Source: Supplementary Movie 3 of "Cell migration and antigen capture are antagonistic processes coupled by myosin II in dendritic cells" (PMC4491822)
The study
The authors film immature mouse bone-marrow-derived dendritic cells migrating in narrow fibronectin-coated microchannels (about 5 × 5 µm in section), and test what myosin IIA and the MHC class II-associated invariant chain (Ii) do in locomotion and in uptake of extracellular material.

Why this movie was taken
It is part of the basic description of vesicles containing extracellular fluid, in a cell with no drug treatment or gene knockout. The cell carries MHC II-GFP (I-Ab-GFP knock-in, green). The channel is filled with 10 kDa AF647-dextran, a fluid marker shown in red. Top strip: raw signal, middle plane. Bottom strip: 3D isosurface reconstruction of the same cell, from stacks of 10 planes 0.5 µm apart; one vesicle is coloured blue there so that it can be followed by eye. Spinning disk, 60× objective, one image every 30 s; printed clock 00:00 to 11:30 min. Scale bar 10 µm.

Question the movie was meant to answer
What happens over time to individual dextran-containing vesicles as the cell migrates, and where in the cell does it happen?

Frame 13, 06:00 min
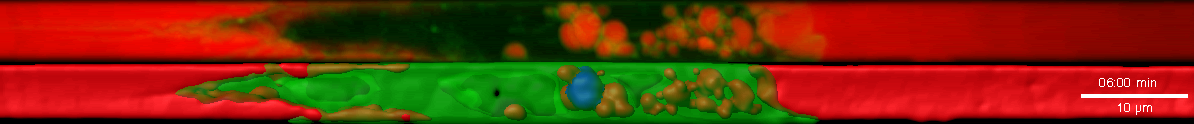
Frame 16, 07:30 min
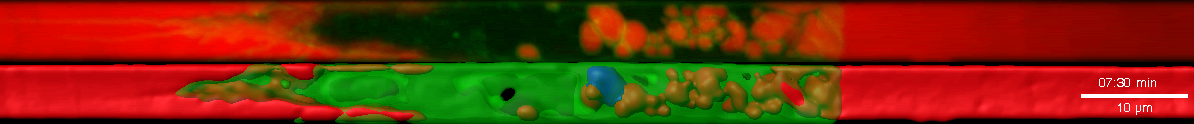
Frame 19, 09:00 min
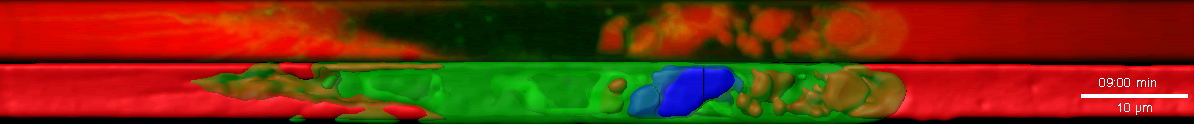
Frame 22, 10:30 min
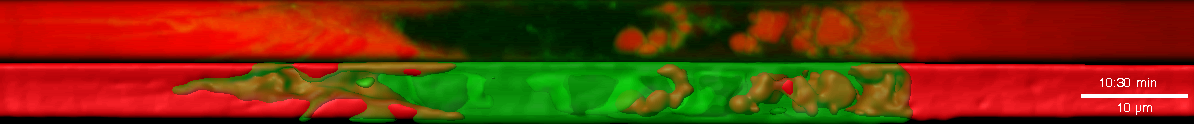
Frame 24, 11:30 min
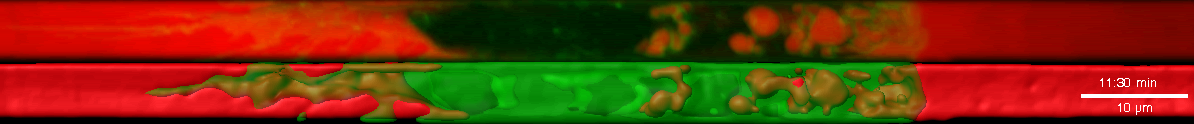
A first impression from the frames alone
Vesicles converge from both sides on the site where the marked vesicle is lost. Seen: from 09:00 the round vesicles just ahead of the dark body are carried forward, by roughly 4 µm by 11:30, though the last step is uncertain because the rearmost vesicle loses its identity. Over the same period the larger front vesicles slip backward, the newest by about 1.6-2 µm since 08:30. The interval between the two groups narrows by about 4-5 µm, and the marked compartment collapses inside it at 09:30-10:30. Inference: a forward push from the body may meet a slow rearward flow or anchorage from the front, which would make a compression zone that packs, fuses and finally squeezes vesicles. This differs from the body simply pressing from one side. The reverse order is also possible, with emptying creating the gap that neighbours then fill.

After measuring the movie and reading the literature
Vesicle groups approach; squeezing is not shown
In three dendritic cells crawling in narrow channels, all five vesicle losses examined lay between a fast-advancing cell body and slower vesicles ahead, but the vesicles ahead moved clearly backward during only one of the five losses, and in the main movie the lost vesicle left an open gap, so crowding is seen but squeezing is not shown.

The tests that would show squeezing are missing or went against it: there is no force or myosin readout in this cell, no scored no-loss periods, and the front neighbours moved clearly rearward during only 1 of 5 losses. The expected raw brightening at opening was also not seen, so outward opening rests on the authors' reconstruction.

Immature dendritic cells in channels carry macropinosomes ahead of the nucleus. The first reader saw rear and front vesicles approach each other as a marked vesicle disappeared and proposed a compression zone.

The approach is real, but mostly from the rear. The body edge advances 4.6 µm from 09:00 to 11:30, including a 2.6 µm identity jump; the newest front vesicle slips back 2.1 µm from 08:30, and the vesicles bordering the site only 0.5-0.6 µm. It is also older than stated: the edge moves 1.28 µm/min from 06:00 to 09:00 and 1.18 µm/min over the next 1.5 min.

I compared five losses in three cells: two here, two in one WT cell and one in one Ii-/- cell of Movie 4. In 5 of 5 the body edge moved faster than the vesicles ahead, and in 5 of 5 those vesicles moved rearward at some time before the loss, though in one they had already turned forward. This supports the reader's packing zone, and neither stated refuter is met. During the loss, however, the front neighbours moved forward in 3 of 5, were slow in the marked event (-0.06 and -0.21 µm/min) and moved clearly rearward in 1 of 5, a WT event that does fit squeezing.

At the marked site dextran fell from 123 to 26 between 09:00 and 10:30 and left a 3.6-3.9 µm gap that stayed open; the flanks closed by only about 0.6 µm during emptying. The label had first grown from about 4 to 17-32 µm², partly by merging. The paper colours it as outside from 08:00. Raw brightness fell from 190 to 157 at 08:30, near the outside level ahead of 165, which is compatible with exchange but does not prove it.

I therefore favour crowding followed by opening and drainage (0.6), with squeezing at 0.12. Cause is untested: the body advances nearly always, so a gradient at losses may be simply the normal state. The paper already reports rearward macropinosomes, emptying ahead of the nucleus and front contraction. Actomyosin squeezing of opened vesicles is known in secretory cells, from the vesicle's own coat. What is left as new is small: five individual losses with neighbour motion before and during them.

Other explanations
1. Two-sided compression that finally squeezes vesicles. For: approach before loss in 5 of 5; WT event 2 clearly two-sided during loss. Against: front neighbours forward in 3 of 5 and slow in 1 of 5 during loss; persistent gap. Probability 0.12 for the general claim; it cannot be excluded for WT event 2.
2. Crowding by the body against slower or anchored vesicles promotes merging and opening, without squeezing. For: 5 of 5 gradient; the marked vesicle is pushed and merges at f16-17. Against or untested: the body advances most of the time, so no contrast between loss and no-loss periods was obtained. Probability 0.35 as a contributor; compatible with the best reading.
3. Emptying makes room and neighbours fill it. For: front neighbours' rearward motion resumes after loss for V770 (-0.48 µm/min, f22-24). Against: approach began earlier; the gap did not fill by f24; front neighbours moved away in 3 of 5 losses. Probability 0.1.
4. Resorption or osmotic shrinkage rather than outward release. Raw brightness did not rise as the caption predicts; the isosurface colour favours outward opening. Probability 0.15.
5. Drift, focus or display artefact for the whole observation. Drift is small and V770 brightness is stable (181-190). The f22-23 edge jump is an identity artefact and inflates narrowing. Probability 0.05.

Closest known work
Nearest: PMC4491822 (source, passages opened). Same cell and event; reports rearward vesicles, emptying ahead of the nucleus and front contraction. Left over: front neighbours' motion before and during individual losses, and the persistent gap, both from few events.
PMC10501449 (passages opened): large fly salivary vesicles open and are squeezed by actomyosin on their own membrane, or collapse fully; the force is local, not from neighbours.
PMC4359923 (passages opened): actomyosin coats compress fused lamellar bodies; other cell type.
PMC9630563 (passages opened): osmotic macropinosome shrinkage by ion channels.
PMC4311620 and PMC6474329: opened by keyword, no match. Other search hits were seen only as titles and openings; none described such a zone.

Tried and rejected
My first draft said two-sided approach occurred in 1 of 3 Movie 4 losses; tracking before as well as during loss corrects this to 3 of 3 before and 1 of 3 during. Onset at 09:00: rejected. Drift: rejected. Raw brightening at opening: tested, not seen. Body edge jump at f22-23: not used as clean motion. The approach rate not rising at loss is weak evidence, because it also shows the gradient was present. Ii-/- late tracks (f25-29) score as low as 0.58-0.65 and serve only for direction; f21-25 scores are 0.91-0.97. WT event 2 body edge includes a vesicle-loss jump. Not run: matched no-loss periods.

